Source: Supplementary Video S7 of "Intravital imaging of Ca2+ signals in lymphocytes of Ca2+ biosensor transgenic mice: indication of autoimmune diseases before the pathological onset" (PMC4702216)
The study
The authors made mice carrying the FRET calcium indicator yellow cameleon 3.60 (YC3.60), switched on by Cre, and use them to film calcium signals in immune cells inside living mice, in lymphoid tissues under various conditions.

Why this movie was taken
It is part of the immunization experiments. The spleen of an anaesthetised YC3.60flox/CD19-Cre mouse, in which B cells express the indicator, was exteriorised and imaged by confocal microscopy. The mouse was immunized with ovalbumin in alum; the matching figure panels are from mice boosted on day 30 and imaged 7 days later. The single panel is a ratio image (YFP/CFP, excitation 458 nm) in rainbow colours showing relative calcium, presumably blue low and red high. White arrows mark cells the authors chose to follow. Frames are 10 s apart for about 10 min; the clock appears to read min:s. Scale bar 25 µm.

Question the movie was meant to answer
What are the calcium levels in splenic B cells of an immunized mouse, and how do they behave over time in individual cells?

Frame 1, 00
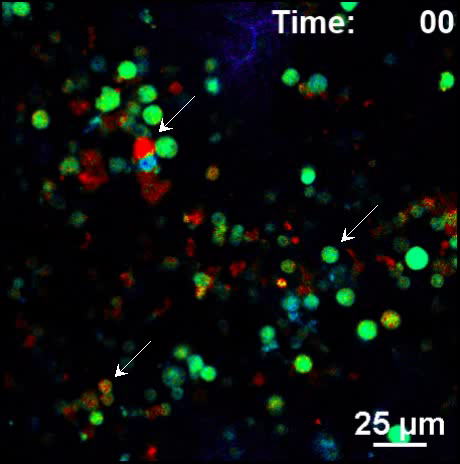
The spleen holds B cells among stromal cells and macrophages, and this mouse has been immunized with ovalbumin, so a small fraction of these B cells probably recognise it. When antigen crosslinks the B cell receptor, Syk and BTK activate PLCγ2, IP3 releases calcium from the ER, and store-operated entry through STIM and Orai sustains the rise; pumps then bring it back down. In YC3.60, calcium-bound calmodulin folds onto its M13 peptide, drawing CFP and YFP together and raising the FRET ratio. The movie asks whether individual B cells hold a steady level, spike or oscillate.

At the start, calcium differs from cell to cell. Most of the rounded cells, roughly 7–11 µm across, sit at an intermediate ratio, including the marked cell right of centre, which suggests resting or near-resting calcium. A minority read higher: the marked lower-left cell and its neighbours moderately so, and the marked upper-left cell strongly, while it touches cells with lower ratios. That contact could be signalling, but one frame cannot show it. The larger cells may be activated blasts. Irregular high-ratio patches are probably not all B cells, since autofluorescent splenic macrophages could mimic high FRET; only change over time will separate signalling from a fixed background.

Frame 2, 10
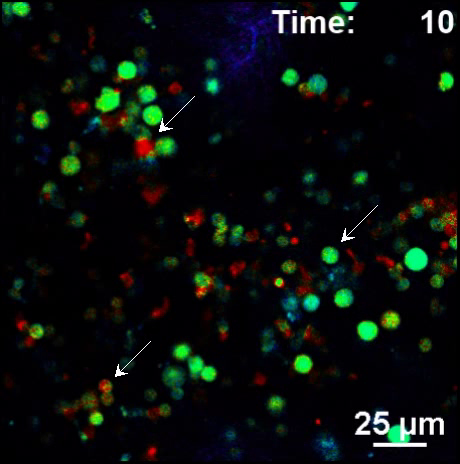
The three marked B cells hold their calcium levels over these 10 s: the upper-left cell stays very high, the lower-left one raised, and the right one near-resting. The upper-left cell therefore shows no sign of recovery yet, which would fit sustained store-operated entry, though two samples cannot exclude fast oscillations or a fixed bright signal. Its intermediate-ratio neighbour stays in contact without rising.

Below this group, the low-ratio cell and the large irregular high-ratio patches largely fade together, while other rounded cells at the same level change profile. Cells above and below that level stay put with unchanged ratios. Crawling follicular B cells in lymph nodes average about 8 µm/min, or just over 1 µm in 10 s (PMC9627044), so they could not leave as a group this fast. More likely the tissue moved while that strip was being scanned, probably with breathing or pulse, and took these cells out of focus. Blood-borne cells passing through the red pulp remain possible for single disappearances. None of this should be read as a calcium change, and the fading patch could still be fixed macrophage autofluorescence.

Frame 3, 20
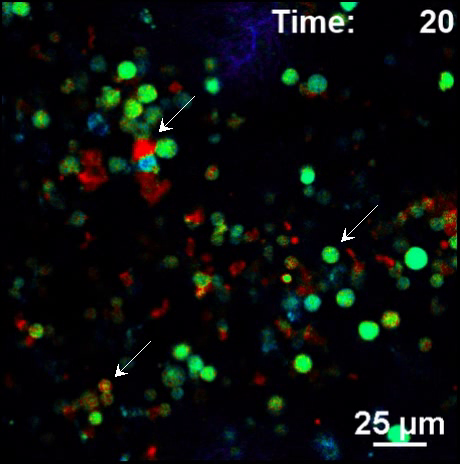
The upper-left marked B cell holds its very high calcium for a third sample. Over 20 s a single brief spike would usually have begun to decay, so this looks more like a plateau, perhaps with Orai entry balancing the pumps. However, the ratio sits at the top of the display scale, where fluctuations would be hidden. Both touching cells keep lower ratios, so calcium is not visibly spreading between them, and a regional optical bias is unlikely. The lower-left marked cell remains raised and the right one near-resting.

The low-ratio cell beneath the upper-left one is back, and so are the irregular high-ratio patches, in the same places and shapes. Meanwhile a different strip, through the cluster above, now shows altered cell profiles. One strip recovering as another is disturbed fits tissue movement through the focal plane during the scan, probably breathing or pulse. The returning patches could still be fixed autofluorescence, for example from macrophages. Much of the apparent cell turnover is therefore probably focus, though passing blood-borne cells remain possible.

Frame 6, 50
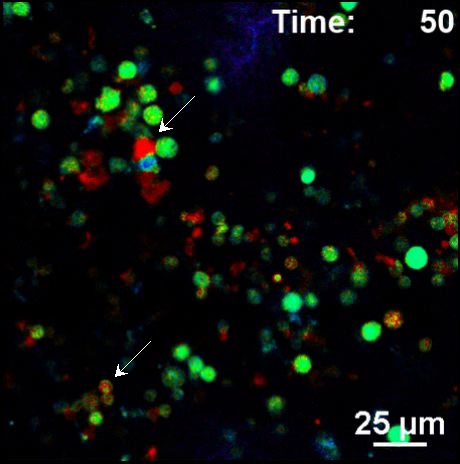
The right marked B cell fires a brief calcium spike: near-resting at clock 20, it reaches a high ratio across its whole body at 30 and is back at its starting level by 40. Its outline and position stay the same and its neighbours do not flash, so this is a signal from that cell rather than focus loss or a passing cell. Rise and fall each took under about 10 s, which suggests a pulse of IP3-driven ER release, quickly cleared by SERCA and plasma-membrane pumps, without lasting Orai entry. Antigen contact, tonic receptor signalling or a chemokine could each trigger it. Such spikes could easily fall between 10 s samples.

The upper-left cell remains very high throughout, a clear contrast with this transient, and the lower-left cell stays raised.

An unmarked cell below the right marked one, already partly raised at clock 00, keeps that level through 40 and then jumps at 50, when its ratio rises across most of the body. This is an abrupt step, not a gradual climb, so it is probably a second spike, here on a raised baseline. The cell is somewhat dimmer at that moment, so a slight focus shift may contribute, but dimming alone would not raise the ratio.

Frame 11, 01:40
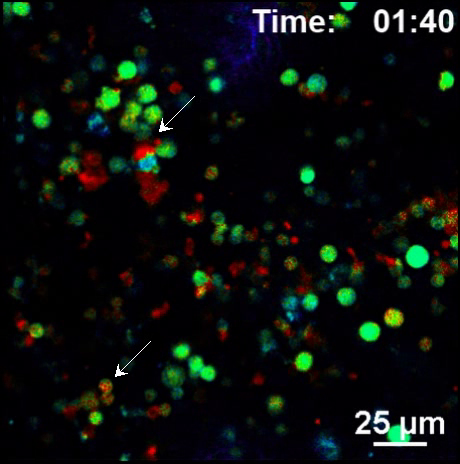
The three followed B cells have kept different calcium states, with no new spike visible. The upper-left cell has now stayed at the top of the scale for about 100 s. In a B cell this would require store-operated entry to keep balancing the pumps, but a dying, leaky cell or clipped autofluorescence would also stay flat. Its smaller profile at 1:40 comes with changes in neighbouring cells, so it is probably a different optical slice, not recovery. The lower-left cell remains raised, and the right cell shows no second spike, so regular oscillation on this timescale is unlikely, though brief spikes could be missed.

The unmarked cell that jumped at 50 is back by 1:00 at the partly raised level it held from the start. Its extra calcium was therefore cleared within about 10 s, as quickly as in the right marked cell, and what persists is its baseline.

A large central cell alternates with smaller, lower-ratio profiles, while nearby bodies come and go in step, strengthening the case for breathing or pulse over blood-borne turnover. Most B cells hardly move over 50 s, whereas follicular B cells in lymph nodes crawl at about 8 µm/min on average (PMC9627044), so these are probably retained or arrested.

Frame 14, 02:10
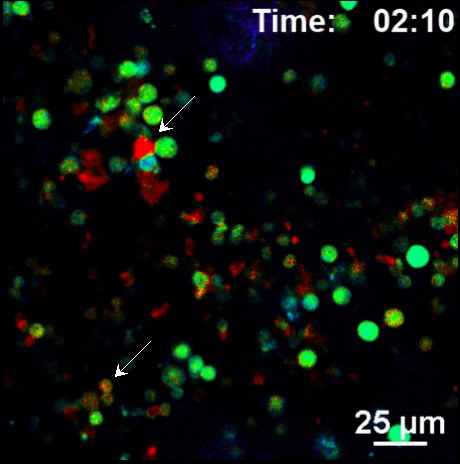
The upper-left B cell still holds its very high calcium at 130 s. Its profile regained full size by 1:50, together with the resting-level neighbour beside it, which supports my view that the shrinkage at 1:40 was an optical slice and not recovery. The two cells stay in contact without the neighbour's ratio rising, so the contact does not seem to pass on a calcium signal. The lower-left cell keeps its elevation. It dims at 1:50 along with its whole cluster and returns at 2:00, which points to focus, not calcium. The right-hand cells show no new spike, and the cell that jumped at 0:50 stays at its partly raised baseline.

A few B cells are moving: two near-resting cells to the right glide about 2 µm in opposite directions over 30 s, while nearby cells stay put. Tissue drift cannot do that, so they are probably crawling, at roughly 4–5 µm/min. My "retained or arrested" reading therefore fits most cells, not all. Their calcium stays low as they move.

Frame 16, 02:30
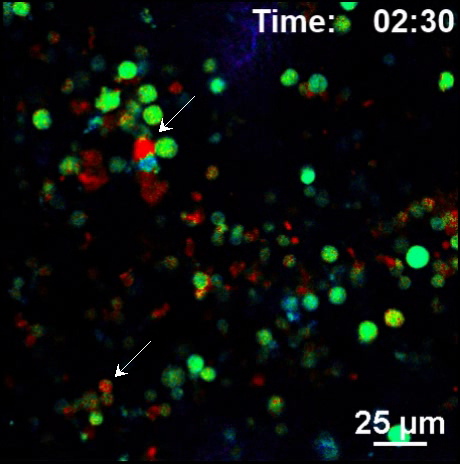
The lower-left marked B cell stays at a high calcium level, and although its ratio reads highest so far at 2:30, this is within about twice its usual frame-to-frame noise. The cell is dim and its cluster mates fade and return at 2:20, so a further rise from renewed IP3 release or Orai entry is possible but not shown. The upper-left cell stays on its plateau with both neighbours low. The right-hand cells show no new spike, and the one that jumped at 0:50 keeps its partly raised baseline.

One near-resting cell right of centre slides about 1.5 µm further while its neighbour stays put, supporting active crawling without a large calcium rise.

Other cells vanish whole by 2:30, including one from a trio whose two partners remain and another at the same level far to its right. Cells disappearing together along one strip, while those just above and below keep their profiles, point to tissue movement through focus during the scan rather than departure by migration or blood flow. It is not a calcium response either.

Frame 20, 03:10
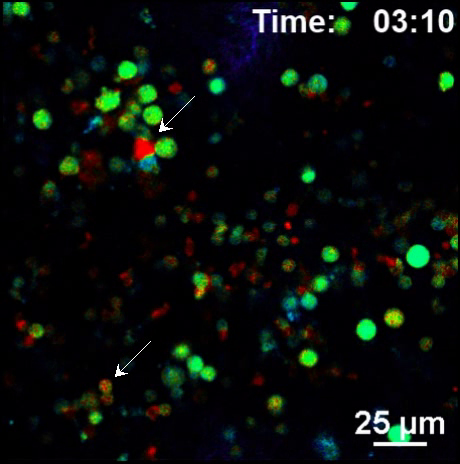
A B cell at the top of the upper-left cluster fires a brief calcium transient at 2:40. Near resting at 2:30, it shows a higher ratio, strongest around its rim, at 2:40 and is near resting again by 2:50. Its place and size do not change and no focus shift crosses it, so this is probably ER release cleared by pumps within 20 s. The lower core is probably saturated fluorescence rather than lower calcium.

A near-resting cell right of centre, probably the crawler followed earlier, shifts about 10 µm toward two near-resting cells that stay put. Most of that is a single ~7 µm step between 2:50 and 3:00. If this is one cell, that is faster than B cells usually crawl, so blood flow or a sudden release from adhesion may have helped. Its calcium stays low.

The upper-left marked cell holds its plateau at 190 s, while the fading of the patch beneath it is a focus excursion. A dim unmarked cell near the top, left of centre, rises modestly and is highest at 3:10 while its neighbour is unchanged, possibly another calcium response.

The lower-left cell fluctuates within its noise around a high level. The missing trio member comes and goes, so it had not departed.

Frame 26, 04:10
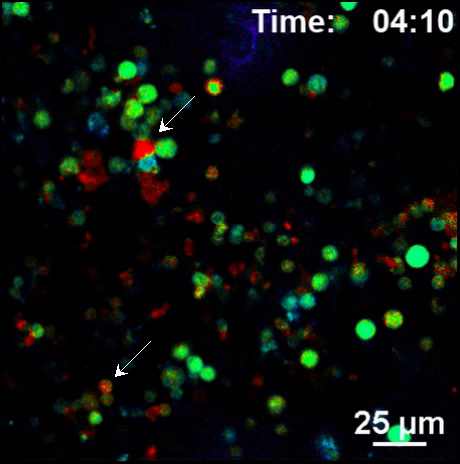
The unmarked B cell near the top, left of centre, now fires a calcium response: near resting through 4:00, it shows a high-ratio rim around a lower core at 4:10. Calcium normally equilibrates across so small a cell within about a second, so the rim need not mean entry at the cortex. The bright core is probably clipped, which holds its ratio down, while the dimmer rim can report the rise. A shifted optical slice is a weaker explanation, although cells beside it change at the same moment, because this cell kept its resting ratio through similar focus shifts at 2:10 and 3:20. The dim cell above it reads lower again, so its rise at 3:10 did not last.

The upper-left marked B cell keeps its plateau at 250 s with its neighbours low, the lower-left one stays raised, and the cell that jumped at 0:50 remains at its partly raised baseline. The former crawler has stopped beside its two near-resting neighbours without a calcium rise.

Groups of cells vanish and return strip by strip, including two of the trio, which fits breathing during the line scan better than blood-borne turnover.

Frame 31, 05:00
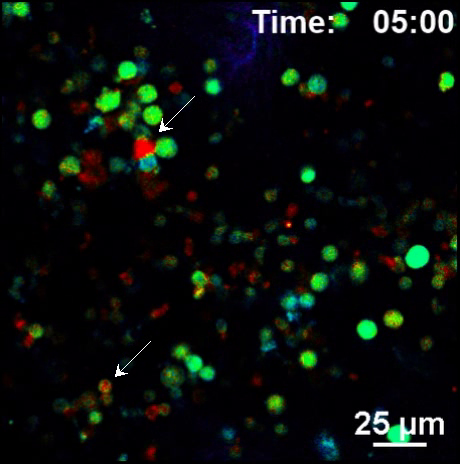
The unmarked B cell near the top, left of centre, has cleared its calcium spike. Its high-ratio rim at 4:10 has gone by 4:20, and the cell then stays near resting through 5:00 at the same position and size. Rise and fall therefore fit within about 20 s, like the right marked cell's spike, probably ER release cleared by pumps without lasting Orai entry. The rim alone does not show calcium entering at the cortex: in a spike, YFP could saturate in the bright core and hide the rise there. Nearby B cells again change profile as the focus moves between 4:10 and 4:20, but such shifts have not raised this cell's ratio at other times.

The upper-left cell keeps its plateau at 300 s with its touching neighbours low, so sustained and transient states coexist. The lower-left cell stays raised, and the cell that jumped at 0:50 keeps its partly raised baseline, with no clear trend. Several B cells near the latter change together at 4:30 and recover by 4:40, again pointing to tissue movement through focus, not calcium.

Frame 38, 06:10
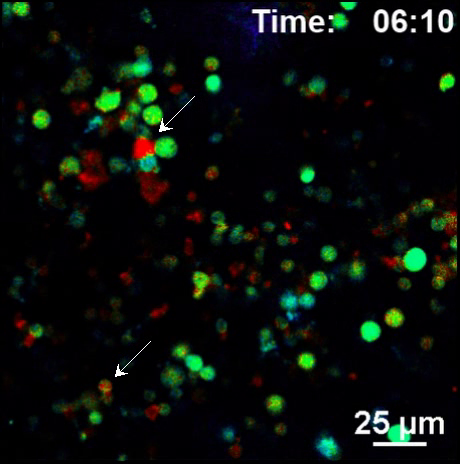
The B cell at the top of the cluster above the upper-left marked cell fires a second brief calcium transient. Near resting at 5:20, it shows a high-ratio rim around a lower core at 5:40 and is near resting again by 5:50. It is the cell that responded at 2:40, in the same place, so it has fired twice about 180 s apart, as repeated ER release between refilling periods would allow. It is not the cell of 4:10, which lies about 40 µm away. Two events do not make a regular oscillation. The cell drops out of focus at 5:30 but is back at full size at 5:40, and other focus losses did not give it a high-ratio rim, so a shifted slice is an unlikely cause. The lower core is probably clipped. By 6:10 it has again lost its bright profile along with others at the same level, so that is focus, not signalling.

The upper-left marked cell keeps its plateau at 370 s with both touching neighbours low. The lower-left marked cell disappears with its cluster at 5:10 and returns still raised, another focus excursion, and the cell that jumped at 0:50 keeps its partly raised baseline.

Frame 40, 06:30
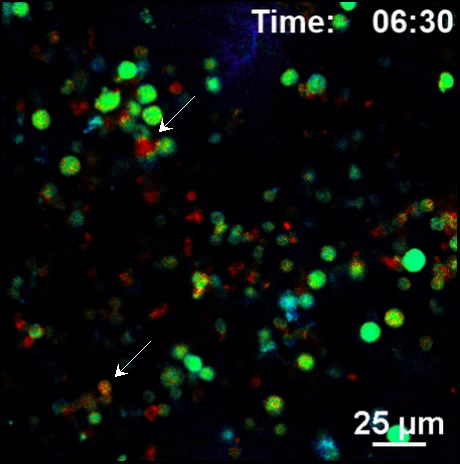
The upper-left B cell probably still holds its high calcium at 390 s, with no convincing recovery. Its profile is unchanged at 6:20, then dims and shrinks at 6:30, yet its core keeps the high ratio. A real fall in calcium should lower the ratio, not just the signal. Both touching neighbours lose profile in the same 10 s, the low-ratio one almost entirely, and the irregular high-ratio patches fade too, so this group has more likely shifted out of focus. The mixed ratio at the cell's margin probably reflects overlap with these neighbours or a weak signal, not local clearance.

The lower-left marked cell stays raised, within its earlier fluctuation.

The repeatedly firing B cell of the upper cluster regains its full profile at 6:20 at a near-resting ratio, and so do two near-resting cells at the same level to its right. They are the cells that had faded at 6:10, in the same places, so this is a return to focus and not migration. No B cell shows a convincing new spike, so quiet, low-calcium cells still predominate.

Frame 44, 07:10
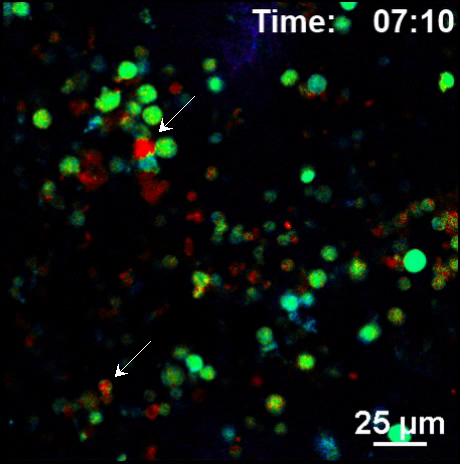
The upper-left B cell still holds its calcium high at 430 s, so the dimming at 6:30 was focus loss and not recovery. It regains its full profile at 6:40, dims again at 7:00 and is back at 7:10, each time together with both touching neighbours and a near-resting cell far to the right at about the same level. That is tissue movement hitting one strip of the scan. Its return at the same size and brightness argues against gross rupture, since a burst cell would lose its cytosolic indicator, but clipped autofluorescence remains possible. If it is signalling, prolonged or repeated calcium rises are the kind calcineurin needs to activate NFAT (PMC7075805). Neither neighbour joins it.

A near-resting cell beside the clock label probably fires a calcium spike at 6:50: its ratio rises, most clearly around the rim, in that frame only and is low again at 7:00. It also brightens as tissue movement crosses it, but it brightened similarly at 5:10 and 5:50 without a higher ratio, so focus alone is a poor explanation. The lower core is probably clipped, as in the earlier rimmed spikes.

The lower-left marked cell stays raised within its noisy range. Most B cells stay quiet.

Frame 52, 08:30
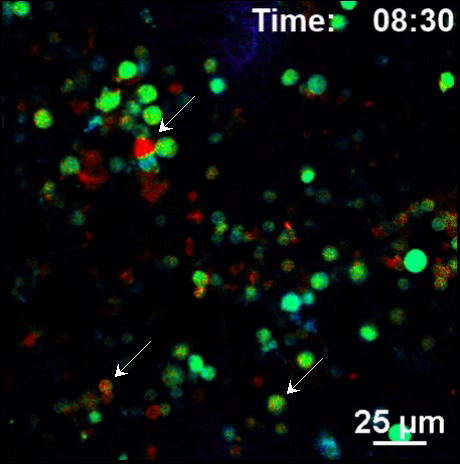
The B cell at the top of the upper-left cluster fires its third very brief calcium transient: it is near resting at 7:50, has a high-ratio rim around a lower core at 8:00, and is near resting again by 8:10. Its outline is unchanged and the cells around it keep their profiles between 7:50 and 8:00, so a shifted slice is a poor explanation. The lower core is probably YFP clipping, so the rim does not prove cortical entry. The same cell fired at 2:40 and 5:40, at intervals of about 180 and 140 s, so it spikes repeatedly, probably releasing ER calcium, clearing it and refilling between bursts. Three events at 10 s sampling are too few to call this a regular rhythm, and others may have been missed.

The upper-left marked cell holds its plateau at 510 s. At 7:50 the low-ratio cell beneath it and the irregular patches vanish together, then return, as with earlier focus excursions. The lower-left marked cell likewise disappears at 7:40 and 8:00 and comes back still raised.

The cell marked by an arrow at 8:30, below and right of centre, is near resting to slightly raised, with no clear spike.

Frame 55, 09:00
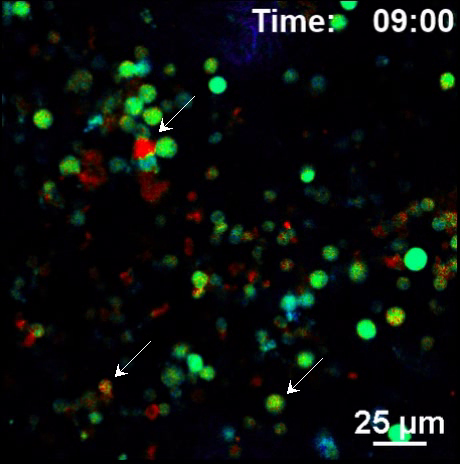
The upper-left B cell keeps its calcium near the top of the scale through 540 s, and its touching neighbours still do not join it, so nine minutes of contact have passed on no visible signal. If this is signalling, Orai entry must still be matching the pumps.

The newly marked cell below and right of centre stays near resting to slightly raised. Its marginally higher ratio at 9:00 is within noise, so it shows neither a spike nor a plateau here. The lower-left cell remains raised.

The partly raised cell toward the lower right, the one that jumped at 0:50, shows its usual mixed ratio when it is bright, at 8:40 and 9:00. It dims at 8:30 and 8:50 as its near-resting neighbour shrinks, so tissue movement, not a calcium pulse, explains its changing appearance.

In the upper cluster, a ragged-edged, near-resting cell is lost at 9:00 as a rounder one becomes clear beside it. Two cells to the right dim simultaneously, which favours a shifted slice over migration. No convincing new spike occurs.

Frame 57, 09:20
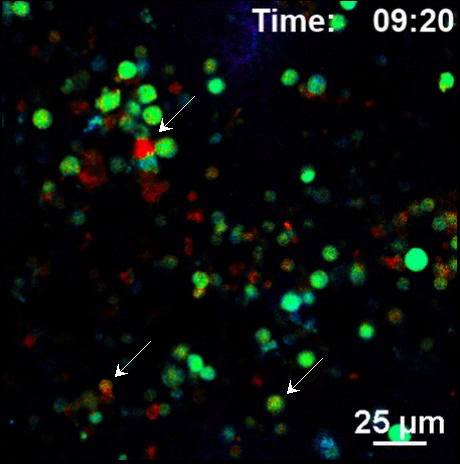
The newly marked B cell below and right of centre fires a brief calcium spike: its ratio rises across most of the cell body at 9:10 and is back near its 9:00 level by 9:20. It keeps its place and nearly its size, and the B cell just above it does not change, so a focus shift is a poor explanation. As with the right marked cell's spike, this suggests a pulse of IP3-driven ER release cleared by SERCA and plasma-membrane pumps, without lasting Orai entry. The ratio at 9:10 looks mixed and need not be the true peak. What triggered it, antigen or something else, cannot be seen.

The upper-left cell holds its plateau at 560 s with its neighbours low. The lower-left one also stays raised, at a ratio about as high as this spike reached.

The ragged-edged cell lost at 9:00 is back, supporting a shifted slice over migration. The partly raised cell toward the lower right dims at 9:20 as its near-resting neighbour shrinks, so that too is probably focus and not calcium clearance.

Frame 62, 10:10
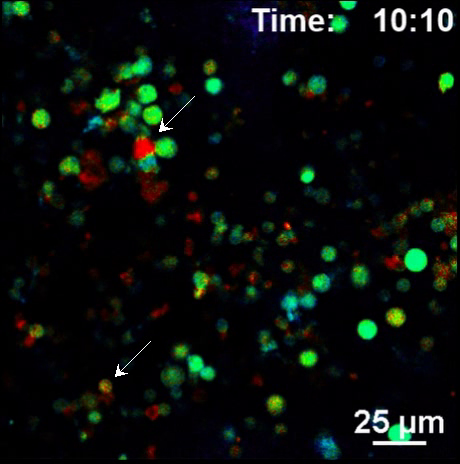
The recently spiking B cell below and right of centre settles back to a slightly raised calcium level and does not fire again through 10:10. One pulse without lasting entry suggests that its pumps returned the released calcium quickly, as in the right marked cell.

The partly raised cell toward the lower right regains full brightness at 9:30, just as its near-resting neighbour enlarges, and both weaken and recover together once more. Its ratio is unchanged, so the dimming at 9:20 was focus and not calcium clearance. Apart from its jump at 0:50, it has held an intermediate level since the start, perhaps through modest store-operated entry or simply a different resting ratio.

The upper-left B cell keeps its plateau at 610 s with both touching neighbours still low, though clipped autofluorescence remains unexcluded; the lower-left cell also stays raised, within its usual noise. Above them, a round near-resting cell alternates with two less regular ones, again pointing to slice shifts.

Splenic B cells here thus show mostly quiet levels, with occasional spikes, one cell that fired three times, and a few apparently sustained rises.

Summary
Splenic B cells at rest keep cytosolic calcium low by pumping it into the ER and out of the cell. Receptor signals can release ER calcium through IP3, and Orai entry can prolong the rise; YC3.60 reports the result as a higher FRET ratio. Most cells stayed at low or intermediate ratios for all 610 s. The right marked cell spiked at 0:30 and was back by 0:40, and the cell marked late spiked at 9:10 and recovered by 9:20. One unmarked cell at the top of the upper-left cluster fired three times, at 2:40, 5:40 and 8:00. A different cell, about 40 µm away, fired at 4:10. Probable single spikes occurred in a partly raised cell toward the lower right at 0:50 and in a cell beside the clock at 6:50, and a weaker, possible one in a dim cell near the top at 3:10. The upper-left marked cell stayed at the top of the scale from 00 to 10:10 while its two touching neighbours stayed low; the lower-left cell stayed high but noisy. Most cells stayed in place and a few moved. In most frames one strip of cells slipped out of focus, which explains most disappearances.

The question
This movie answers it partly. Calcium levels differ between B cells: most look low and steady, several spike for under about 20 s, at least one repeatedly, and a few look raised throughout. The best evidence is the right marked cell at 0:20–0:40, the late-marked cell at 9:00–9:20 and the cluster cell at 2:40 and 8:00, all in place and untouched by focus shifts. Sampling every 10 s misses or truncates spikes: in the paper's spleen movie without stated immunization, filmed every 2 s, two clear spikes rose within a few seconds and lasted about 8–12 s. Brief spikes are therefore not unique to immunized mice. The ratio is uncalibrated and clipped in the brightest cells, the display scales differ between movies, and no antigen label is present, so these movies cannot say whether immunization caused the patterns.

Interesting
First, the upper-left cell's plateau never appeared in its touching neighbours. It could be an antigen-engaged cell with sustained Orai entry; in immunized lymph nodes, calcium-high cells occur among antigen-specific B cells and plasmablasts (PMC8060033). It could also be a dying cell, or not a B cell at all, since fixed irregular patches nearby sit at the same ratio and the CD22-deficient spleen movie contains a similar fixed body. I am confident of the persistence, not of the cause. The lower-left cell, which is not clipped and reads about as high as the 9:10 spike, may be the better candidate for sustained signalling. Indicator-negative littermates, a viability dye, and an Orai or BTK inhibitor would separate these.

Second, one cell fired at intervals of about 180 and 140 s without moving. This could be repeated receptor input or cycles of ER release and refilling. Its high-ratio rim around a lower core is most likely clipping of a very bright core, because dimmer cells rose across the whole body. Three events are too few to call a rhythm. Subsecond imaging at lower gain, with raw CFP and YFP, would decide both points.

Third, one near-resting cell apparently shifted about 10 µm by 3:10 and then parked beside two others through 10:10 without a visible calcium rise. In lymph nodes, moving B cells mostly fluctuate at low calcium and sustained rises required arrest (PMC8060033); here arrest alone did not bring one. Confidence is low, because a ~7 µm step could be flow or mistaken identity. Faster volumetric tracking with labelled vessels would test it.

